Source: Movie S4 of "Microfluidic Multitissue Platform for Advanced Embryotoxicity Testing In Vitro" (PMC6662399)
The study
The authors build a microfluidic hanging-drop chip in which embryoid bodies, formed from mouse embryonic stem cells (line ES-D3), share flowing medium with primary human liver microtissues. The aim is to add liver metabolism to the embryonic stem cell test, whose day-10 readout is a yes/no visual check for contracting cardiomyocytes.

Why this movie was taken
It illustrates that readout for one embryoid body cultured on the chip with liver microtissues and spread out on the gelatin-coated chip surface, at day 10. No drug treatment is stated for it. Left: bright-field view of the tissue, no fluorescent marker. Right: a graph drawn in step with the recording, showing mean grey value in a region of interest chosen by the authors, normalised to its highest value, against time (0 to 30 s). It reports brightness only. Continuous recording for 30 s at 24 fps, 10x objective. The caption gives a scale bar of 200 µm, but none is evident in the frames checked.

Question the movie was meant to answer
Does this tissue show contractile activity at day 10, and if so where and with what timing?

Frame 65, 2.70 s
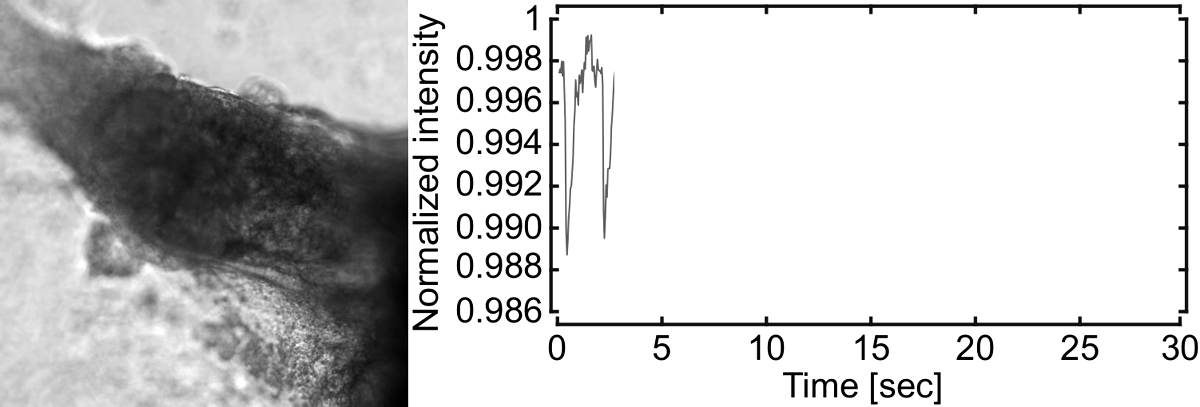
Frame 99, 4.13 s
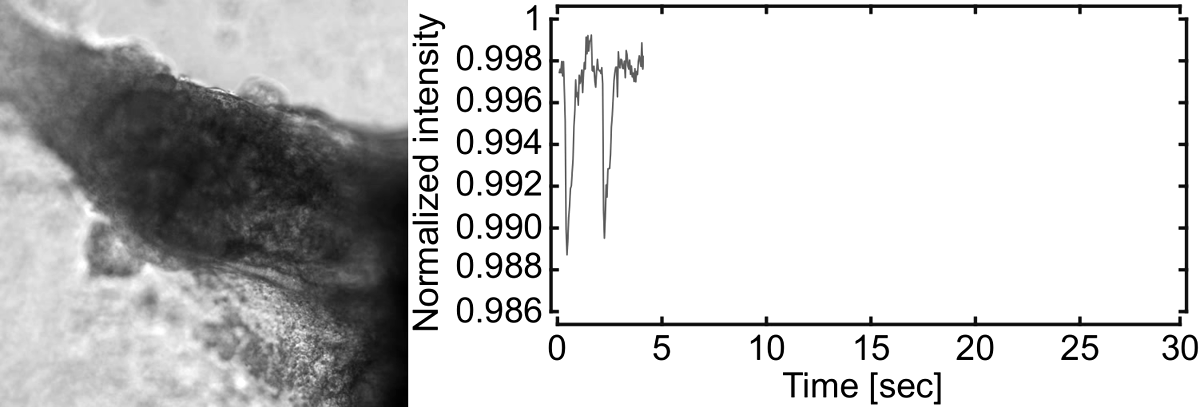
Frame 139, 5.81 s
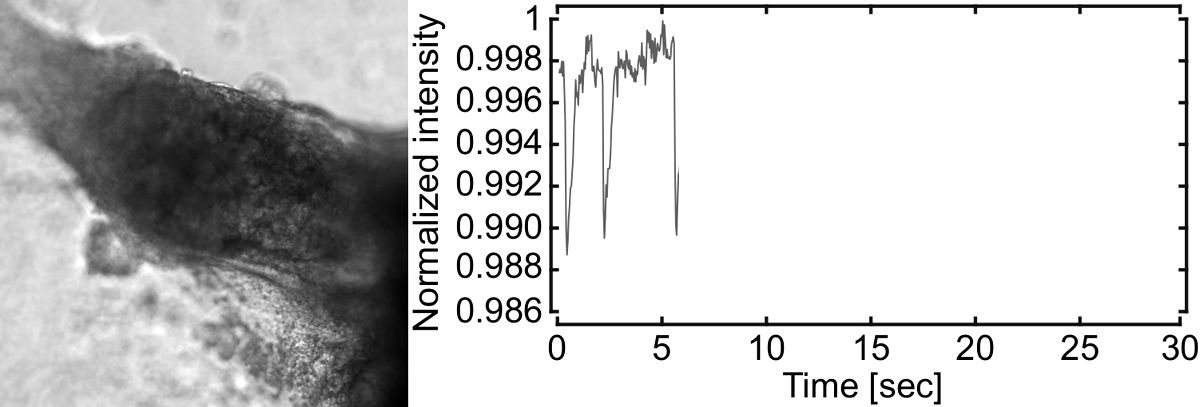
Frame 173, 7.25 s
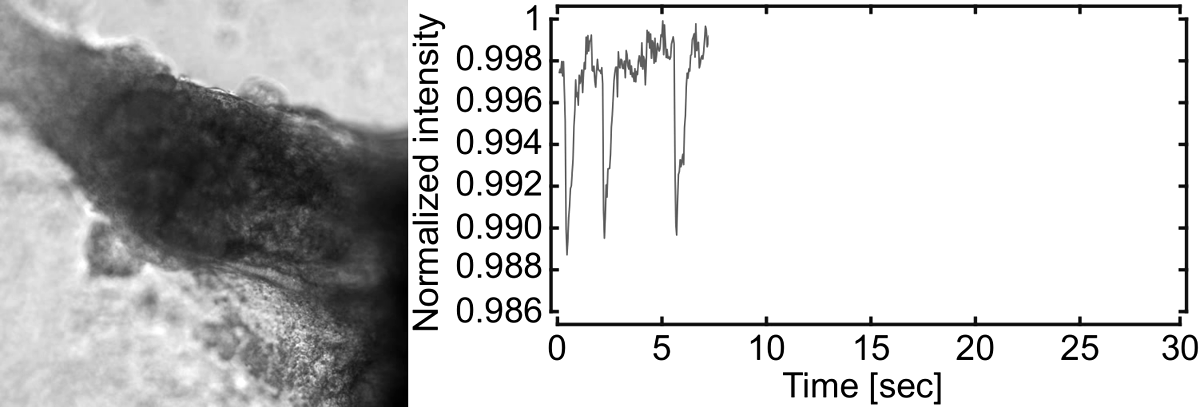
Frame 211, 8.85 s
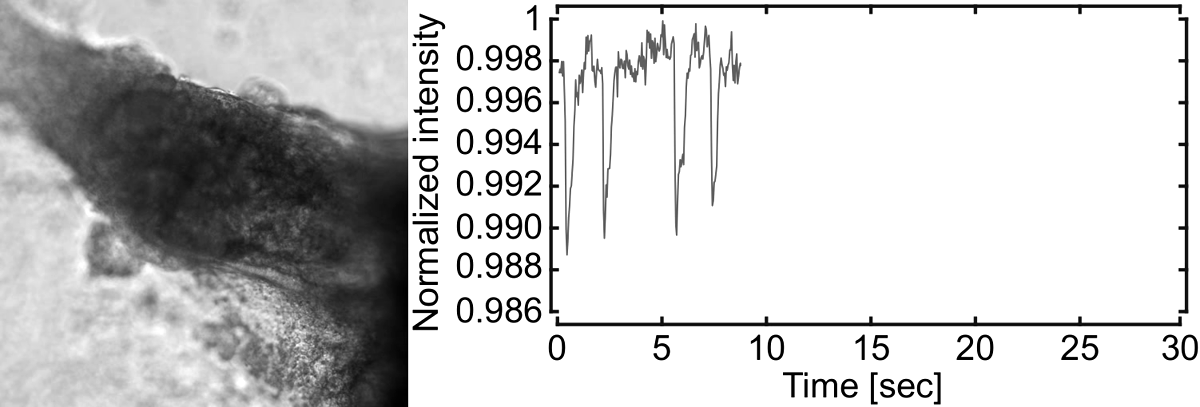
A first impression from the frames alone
The long pause coincides with a change of leader, from the margin to the main muscle. Seen: the margin leads beats 1 and 2. Both regions are then silent for about 3 s, and the first beat after the pause is led by the main muscle, which also leads beats 4 and 5. The margin goes about 4 s without a twitch (1.85 to 5.90 s), although most of its other intervals are about 0.9-2 s. Established: when a leading cardiac pacemaker stops, a subsidiary one can escape after a delay and then drive at its own slower rate. Inference: the margin may have failed to discharge and the main muscle escaped. This reading uses the change of order, which the dropped-impulse and slow-pacemaker ideas in the notes leave out.

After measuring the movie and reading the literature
A third beating patch keeps time through pause
During a 3.5-second pause in one beating embryoid body, a small third patch at the edge of the picture kept twitching about every 1.75 seconds, so the pause may be one unanswered pacemaker signal and not a stopped leader replaced by a backup.

The claim that would settle the mechanism, that a signal was fired and blocked, needs voltage or calcium imaging of the uncropped field and cannot be tested here. What follows is motion in one embryoid body with one pause.

The body beats 20 times in 30 s, with one 3.46 s pause between beats 2 and 3; the other 18 intervals are 0.84-1.77 s. The first reader saw the margin lead before the pause and the main muscle lead after it, and proposed that the margin failed and the muscle escaped.

Half of the observation stands. The margin twitches ahead of beats 1 and 2 and has no separate pre-twitch before beats 3, 4 and 5. That the main muscle leads those beats is not shown: both regions start within one 84 ms sample.

The interpretation is not supported. By an automatic rule 11 of 20 beats are margin-first and the leader changes in 10 of 19 transitions, 9 of them without a pause. A change at the single pause is therefore about an even chance. Nor is the tissue silent in the pause. A patch at the lower right edge twitches at 1.69, 3.5, 5.22, 6.91 and 8.68 s, far above its resting noise. Four clean events share one spatial pattern that blank background lacks, and the period is 1.75 s with 3% variation.

The main muscle starts 0.28-0.44 s after 4 of these 5 twitches. The one at 3.5 s gets no answer, and the pause is close to two patch periods. The inference is a weakly coupled area whose signal once failed to cross, as in clinical exit block. Against it: there are only five events, the phase test is post hoc (p about 0.01), two independent clocks of similar rate fit nearly as well, and beat 2 also has a margin twitch in between. No separate patch twitch precedes the last 15 beats. I put this reading at about even.

The source paper plots the pause from one box in Fig. 5b, where a second moving area lies untraced at lower right. Fig. 6a, the same body, shows extra actinin islands in that direction, but none can be matched to the patch. The authors decline rhythm analysis. In their Movie S5, another body, a slow area answers 17 of 31 beats of its neighbour (plotted in Fig. S5), so partial responses are ordinary in this preparation.

Rotating initiation sites and pauses over 3 s are known from 30 s recordings of rat heart cells on PDMS. What remains is one suggestive pairing of a pause with an unanswered twitch: a new case of a known kind.

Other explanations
1. Margin stops, main muscle escapes (first reader). For: 2 of 2 beats before the pause are margin-first and 3 of 3 after it are not. Against: changes occur in 10 of 19 transitions, so a change at the single pause is about an even chance; 9 of 10 changes have no pause; main onset is not resolved ahead of margin; a third area twitches 0.36 s before the post-pause beat. About 0.12.
2. Independent clocks: patch and main muscle both near 1.7 s, the muscle skips once by its own failure. For: few events; the phase test does not exclude it. Against: delay kept at 0.28-0.44 s on both sides of the pause. About 0.3.
3. Mechanical and not electrical link: patch tugs trigger the muscle. The patch moves the right end of the margin by about 0.1-0.2 px. Not separable here; a variant of the lead reading.
4. Artefact. Against: local, repeatable signed pattern, 1.75 s rhythm unlike the roughly 0.5 s codec ripple, blank background still. About 0.03.

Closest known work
Nearest: PMC4452796 (opened, passages): neonatal rat cardiomyocyte layers on PDMS; 30 s recordings with up to three initiation sites taking turns, and pauses over 3 s counted. Same: shifting sites, pauses, recording length. Left as new: only the pairing, in one embryoid body, of a pause with a visible twitch of another area that went unanswered.
PMC9135279 (opened, passages): software for pacemaker translocations in cardiomyocyte cultures; same leader shifts, no pauses in the passages read.
PMC12900431 (opened, passages): phase resetting, entrainment, blocked beats and delays between two pacemakers, in human stem-cell spheroids and ECGs; same theory, different system.
PMC4722014 (opened): clinical Mobitz II exit block, long interval twice the short; same timing logic.
PMC8633008 (opened, passages): motion analysis of mouse embryoid body beating areas; nothing on pauses or block in the passage returned.
PMC6662399 (source, opened).

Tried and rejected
Phase correlation first failed on an argument error; rerun in a check. Threshold onsets failed for beats 7, 8, 10 and 17 because the baseline overlapped the previous beat; fixed-baseline traces used instead. Onset maps crashed once; rerun in a check. Hand-scored leader sequence replaced by an automatic rule with the same result. Reset of the patch by main beats: its intervals are 1.69-1.81 s with or without an intervening beat, so no reset is visible. Reversal of order after 10 s: dropped from the main claim, because the second dip may be relaxation. Automatic twitch search also flags 9.35 s, which is the second dip after beat 5 and not counted as separate. Movie S5 at about 8-10.6 s looks spliced or irregularly captured and was excluded. The simple null in a check for Movie S5 delays (p below 0.001) shows coupling of some kind there, not block. Reopening the main movie for the skipped frames was refused.

